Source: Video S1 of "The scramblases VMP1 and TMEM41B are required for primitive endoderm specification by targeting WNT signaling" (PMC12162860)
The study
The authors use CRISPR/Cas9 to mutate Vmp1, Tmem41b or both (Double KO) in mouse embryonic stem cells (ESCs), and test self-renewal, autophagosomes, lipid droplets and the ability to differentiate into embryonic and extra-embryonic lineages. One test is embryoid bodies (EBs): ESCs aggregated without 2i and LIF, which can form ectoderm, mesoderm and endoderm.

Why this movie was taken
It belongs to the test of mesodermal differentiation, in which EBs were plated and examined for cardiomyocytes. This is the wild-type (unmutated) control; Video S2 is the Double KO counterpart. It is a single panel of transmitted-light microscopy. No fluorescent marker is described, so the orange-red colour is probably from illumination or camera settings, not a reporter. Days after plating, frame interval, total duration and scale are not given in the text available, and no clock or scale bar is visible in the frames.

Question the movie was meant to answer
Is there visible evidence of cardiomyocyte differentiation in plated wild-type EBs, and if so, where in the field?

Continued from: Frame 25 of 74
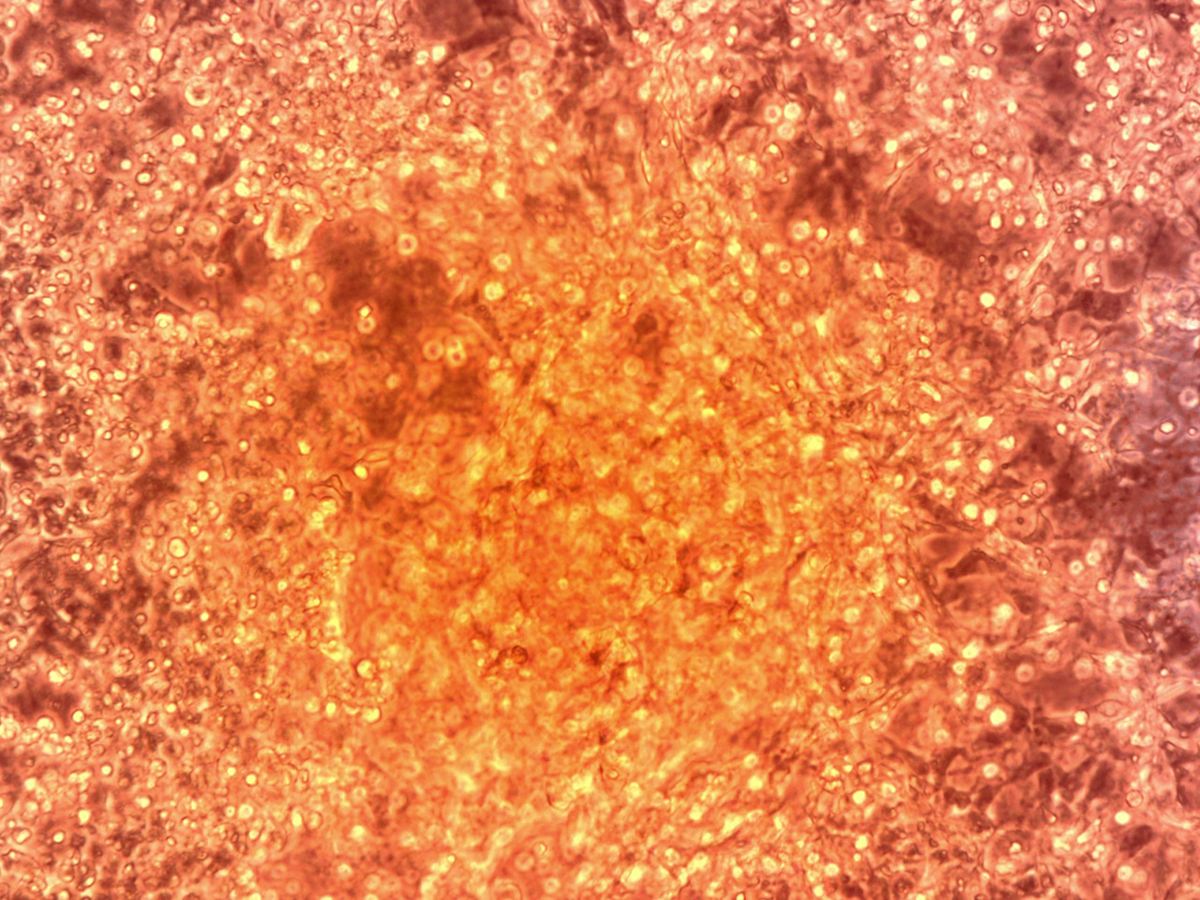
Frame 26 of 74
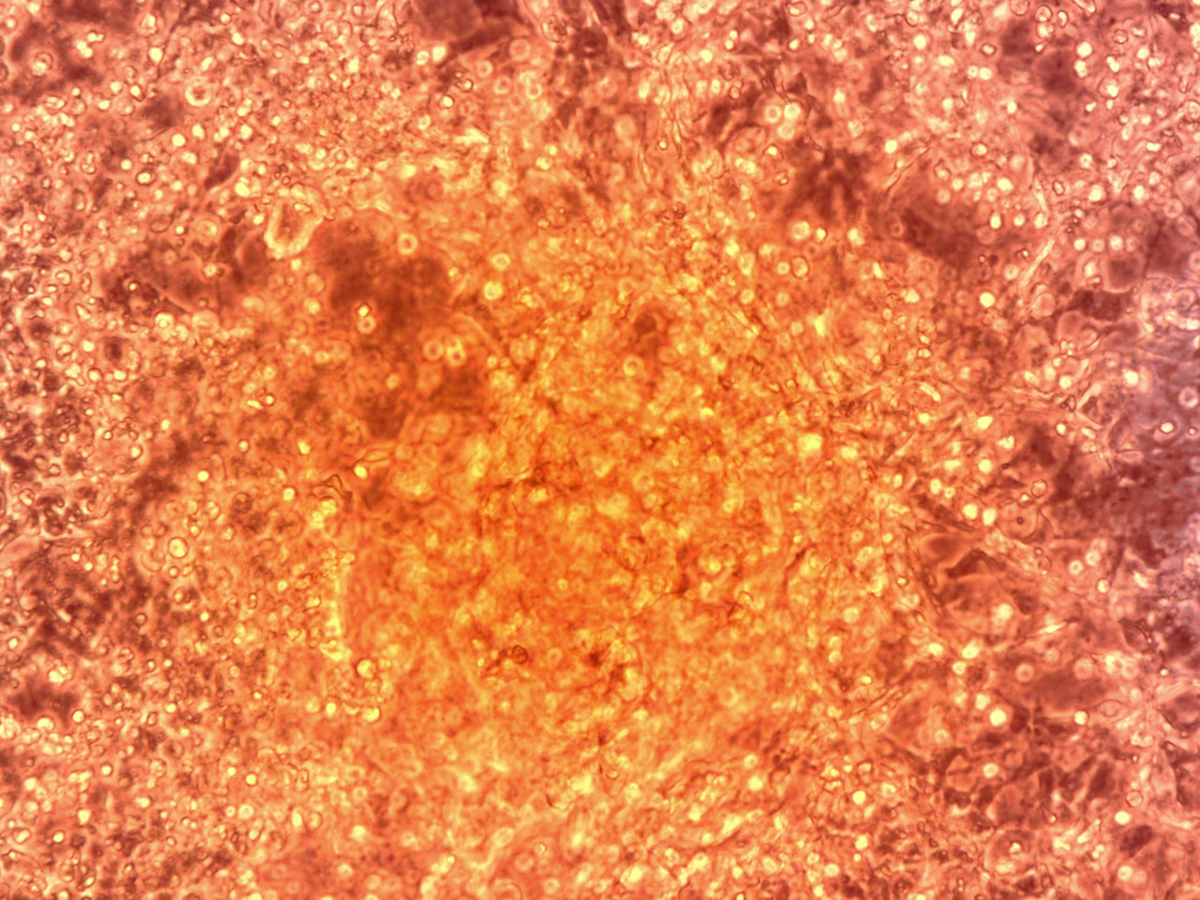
The contraction reaches the upper central tissue, while the flank completes its pull. Cells along the upper edge and around the compact dark body are now drawn strongly toward the thick centre, and the bright round cells on the flank move farther inward, to about a quarter of a round cell's width from rest. The far band has stopped advancing. All parts of the arc have moved toward the centre, and the paired round cells by the dense clump move less than a quarter as far, so force generated within the arc explains this better than drift of the dish. The dark body looks paler and broader and the ring-shaped cell beside it becomes crisper, suggesting that parts of the multilayer also tilt or rise through the focal plane.

If these are coupled cardiomyocytes, calcium is probably still high and myosin still cycling on actin, with tension passed through cell junctions to overlying and neighbouring cells. Relaxation has not yet been seen, so a full beat is still unproven.

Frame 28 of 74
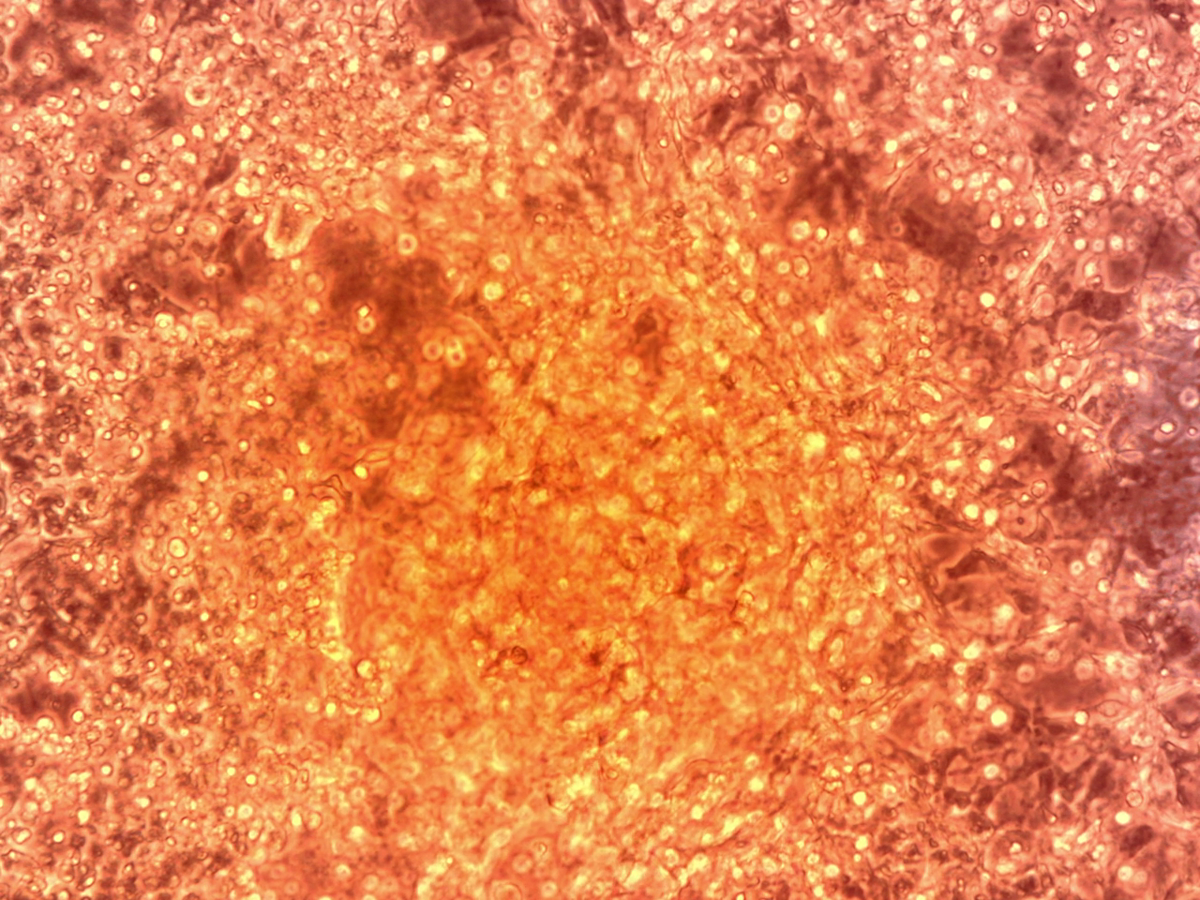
The arc relaxes, completing the contraction that began at frames 24 to 25, which is the recoil needed to call this a beat. The far band and flank are already moving back outward by frame 27, while the upper central tissue is still nearly fully drawn in. By frame 28 the flank cells have made about three quarters of their return, the upper tissue about half, and the compact dark body regains its head-and-tail shape. The paired round cells by the dense clump move little, so a local, reversible pull fits better than stage drift or settling.

In other cardiac cultures, calcium is pumped back into the sarcoplasmic reticulum and out of the cell, cross-bridges release, and stretched neighbours and matrix restore length; that probably happens here. The return repeats the outward movement of the opening frames, so the movie probably opened late in an earlier beat. Two relaxations about 25 frames apart suggest a rhythm, but regularity needs another cycle. Cardiomyocytes somewhere in this arc are now the likeliest source, inferred from movement without a marker.

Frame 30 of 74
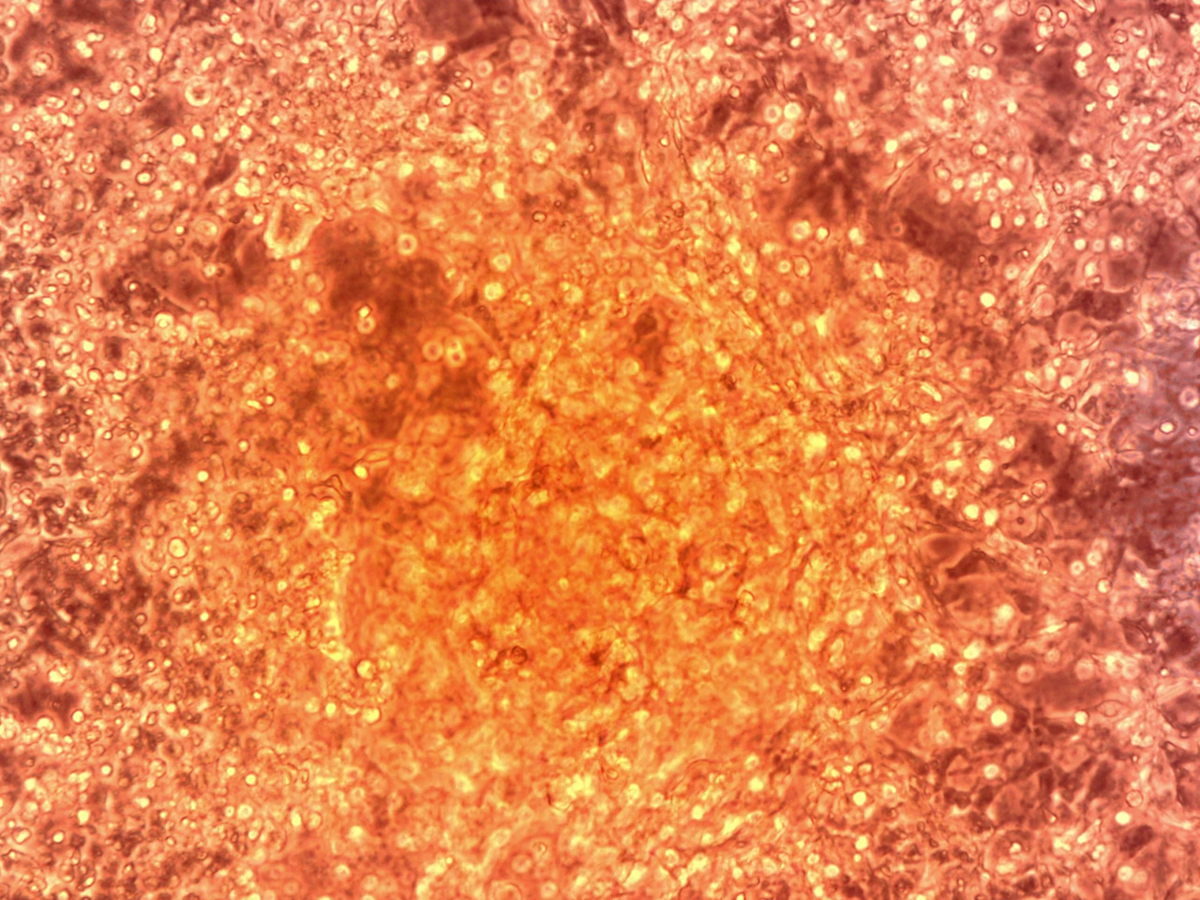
The arc finishes relaxing and settles close to rest. Most of the recoil was over by frame 28 in the flank; the bright round cells there creep a little farther outward, the upper central tissue, which let go later, makes a larger final return, and the ring-shaped cell beside the compact dark body fades from focus. The tissue now closely resembles its long quiet state, so the deformation was reversible, as expected of elastic tissue pulled and then released, and not of settling or migration.

The tissue was strongly shortened for only about three frames, against roughly twenty of rest. If these are cardiomyocytes, the last cross-bridges are probably letting go as calcium falls, while neighbours and matrix restore the final bit of length. In other cardiac cultures, ion channels recover during such rest and pacemaker-like cells drift toward threshold. If the earlier spacing of about 25 frames holds, the same arc should begin to shorten again near frame 49; a repeat there would support a rhythm.

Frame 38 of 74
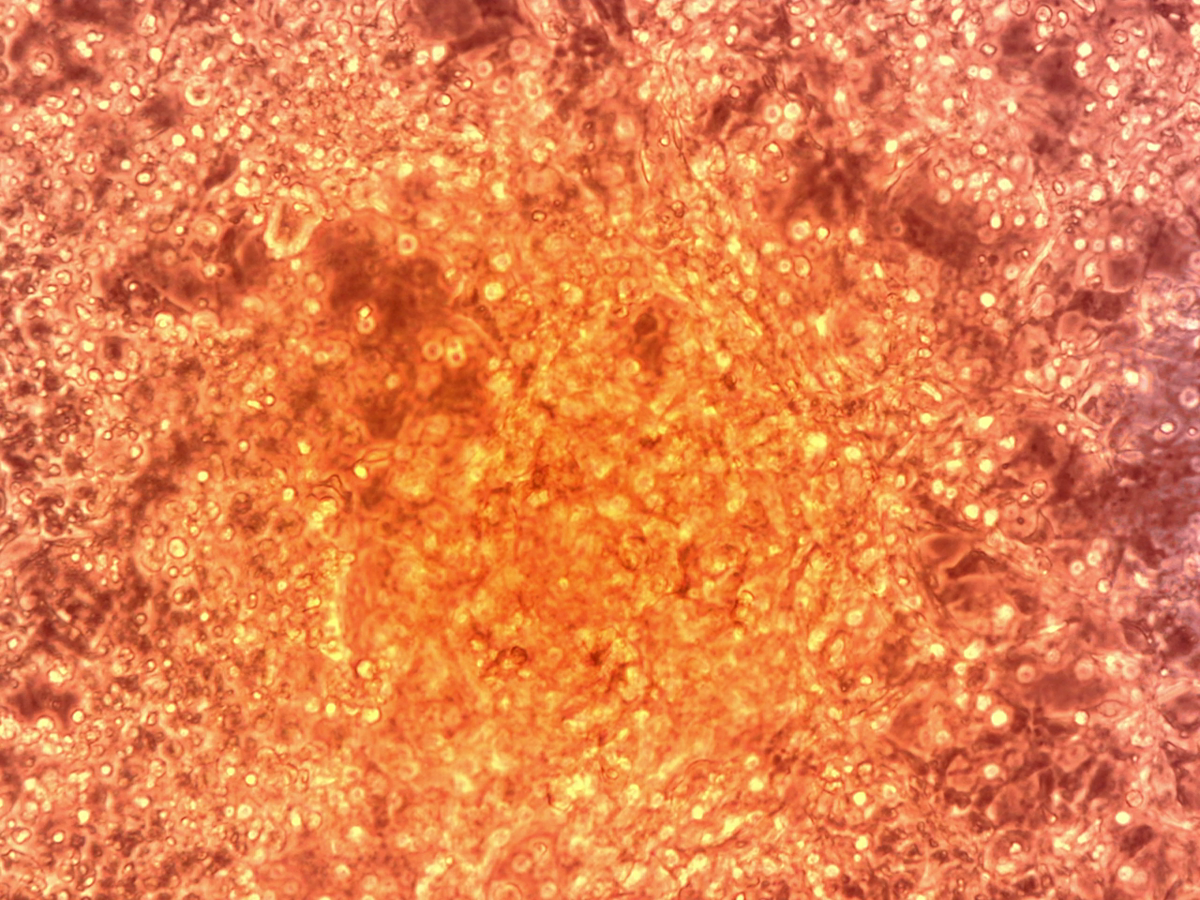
The patch stays at rest through frame 38, with no shortening and no further recoil. The compact dark body keeps its head and tail, and the bright round cells and slender cells on the flank, which were drawn inward during the beat, hold their positions. The tissue has therefore returned to a stable resting length, which fits a brief, spontaneous contraction better than a lasting disturbance of the culture.

No other part of the outgrowth contracts during this pause either, including the flat cells and dense clumps beyond the flank. That gives no sign of a second, independently paced beating area in view, although non-beating cardiac cells would look the same. If the patch is cardiac, calcium is probably low and its pacemaker-like cells are drifting back toward threshold. The quiet is consistent with the expected beat near frame 49, but does not yet test it.

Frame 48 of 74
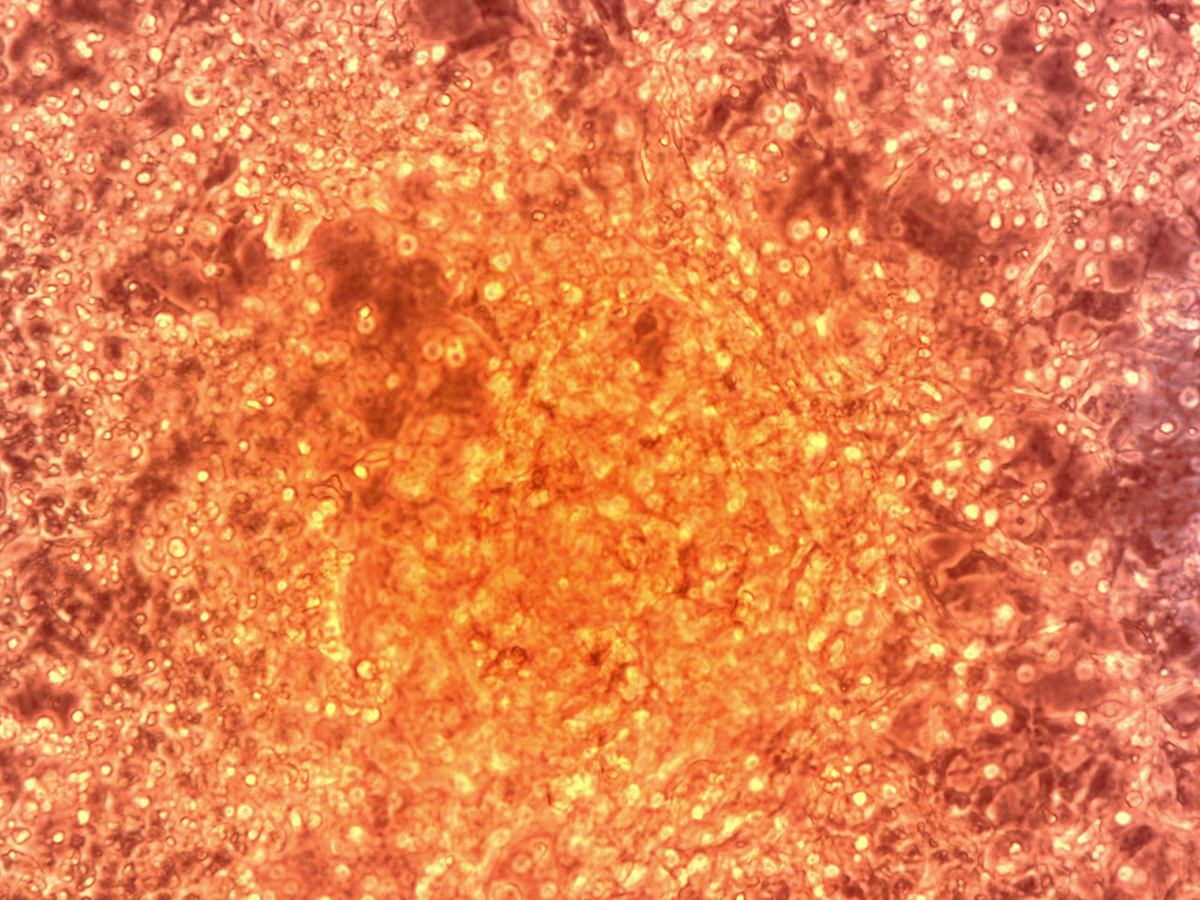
The patch stays at rest through frame 48, with no contraction and no slow creep. The compact dark body keeps its head and tail, and the bright round cells and slender cells on the flank hold the positions they regained after the beat. A contraction like the last one, about three frames long, would have shown in this stretch.

The rest has now lasted nearly as long as the one from frame 4 to frame 24. That fits a patch that fires only after a long recovery, rather than irregular twitching, though one measured pause cannot establish a rhythm. If these are cardiomyocytes, calcium is probably low, with pacemaker-like cells nearing threshold in a slow depolarisation that moves nothing and so cannot be seen here. The beat predicted near frame 49 is now due: shortening of the same patch would support a regular pacemaker, while continued stillness would weaken that idea without undoing the beat already seen.

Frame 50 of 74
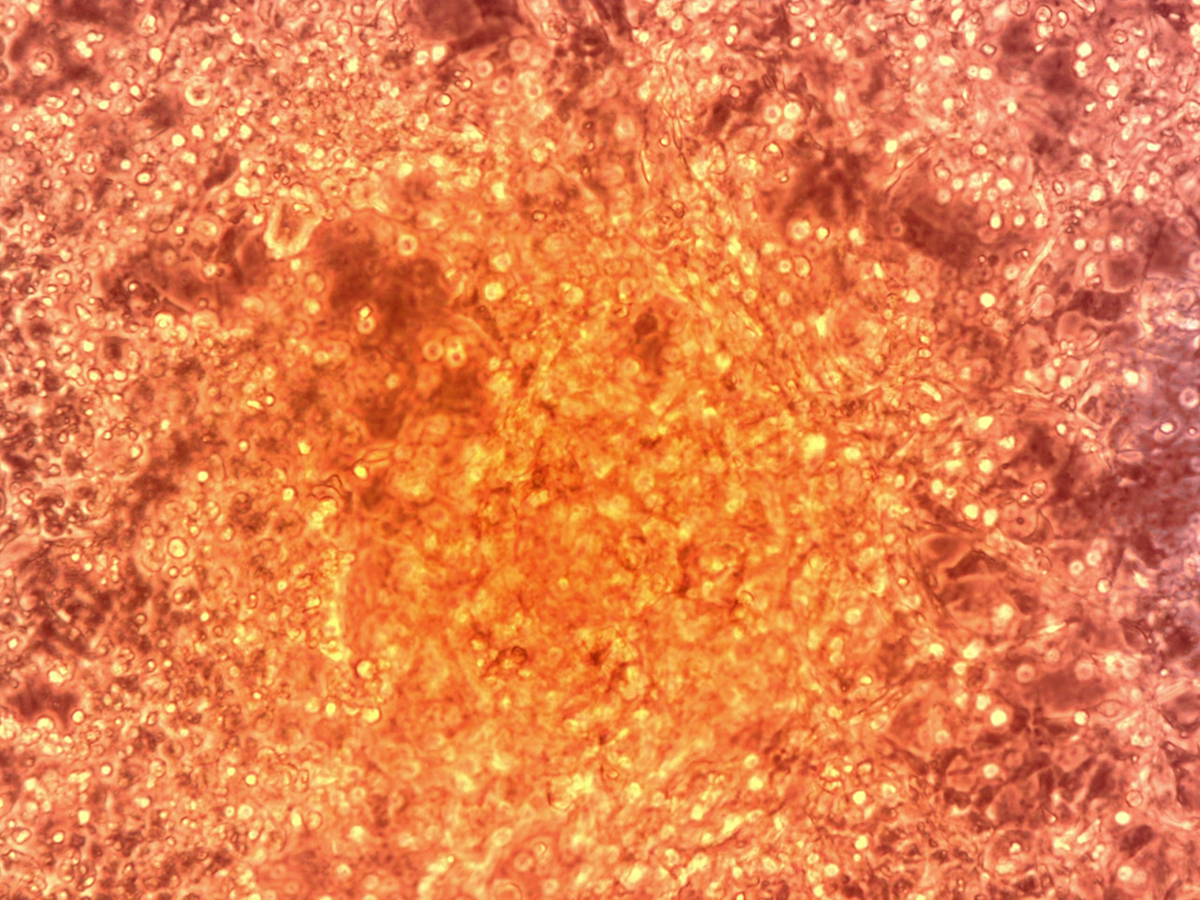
The same tissue fires again almost on schedule. The arc is still at rest in frame 49, and by frame 50 the far band and the flank are being pulled inward, about 25 frames after the last onset and in line with the spacing between relaxations. That repeat supports spontaneous, rhythmic activity rather than a chance twitch or a dish disturbance.

The far band has covered about half of its earlier travel and the flank cells about a quarter, while the upper central tissue has hardly moved and the compact dark body keeps most of its tail. The broad, flat cells just beyond the flank barely move. This catches the contraction at an earlier stage than frame 25 did, with the same parts leading.

If these are coupled cardiomyocytes, pacemaker-like cells have probably reached threshold, perhaps nearer the far band, and gap junctions are passing excitation on along the arc. Row-by-row camera readout may exaggerate the delay, and some cells may only be dragged. Arrival in the upper tissue and then recoil would complete the second beat.

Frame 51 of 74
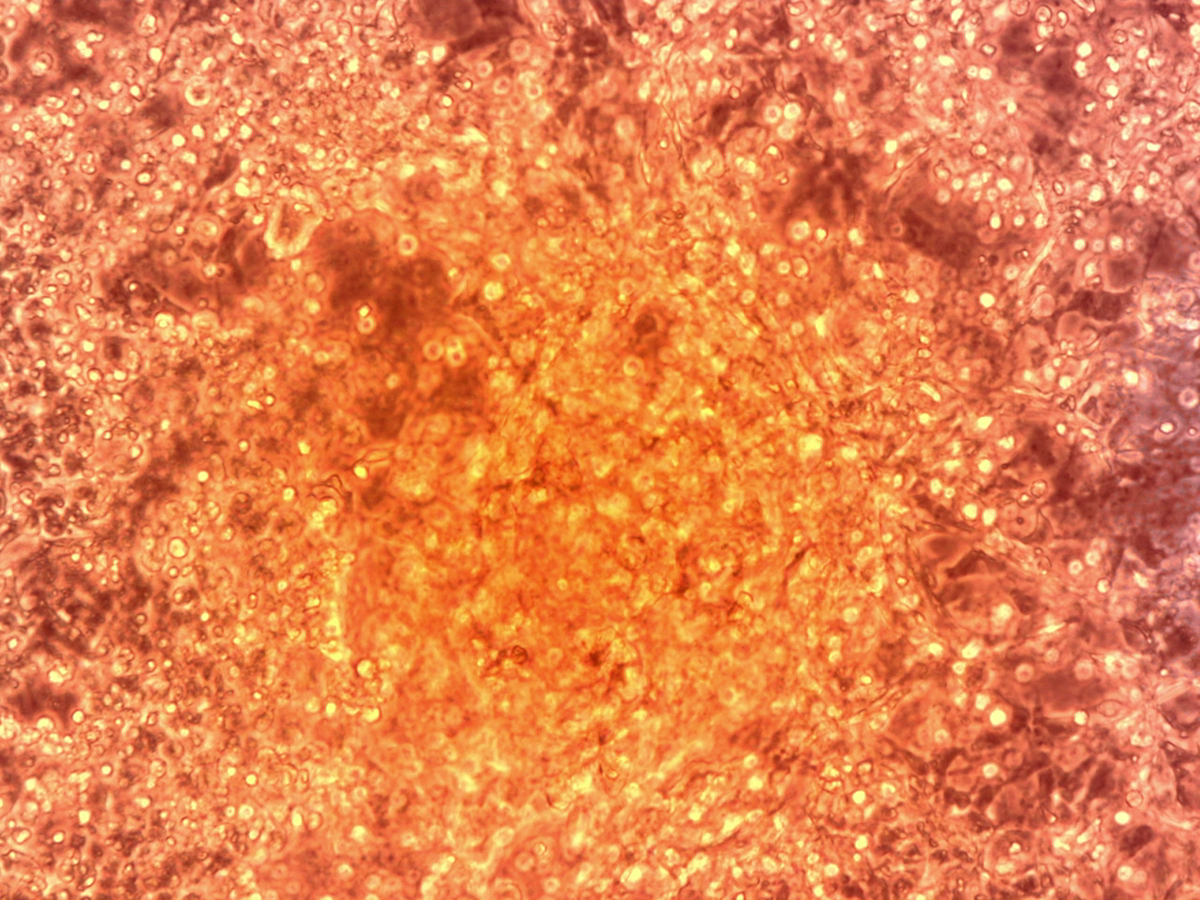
The contraction now takes in the whole arc, following the same course as the first beat. The upper central tissue, nearly still in the last frame, is drawn strongly toward the thick centre, and the bright round cells on the flank move inward by most of their full travel, to about a quarter of a round cell's width from rest. The paired round cells by the dense clump move less than a quarter as far, so the pull comes from within the arc. The compact dark body's tail fades, the ring-shaped cell beside it sharpens, and darker patches emerge at the tissue's upper edge, so parts of the multilayer are probably also rising or tilting through the focal plane. The ring cell sharpened at this same stage of the first beat.

Repeating the sequence in the same place suggests a fixed contractile patch with a stable mechanical layout rather than scattered twitches. If it is cardiac, calcium is probably still high and myosin still cycling, with junctions dragging passive neighbours along. Recoil has not begun.

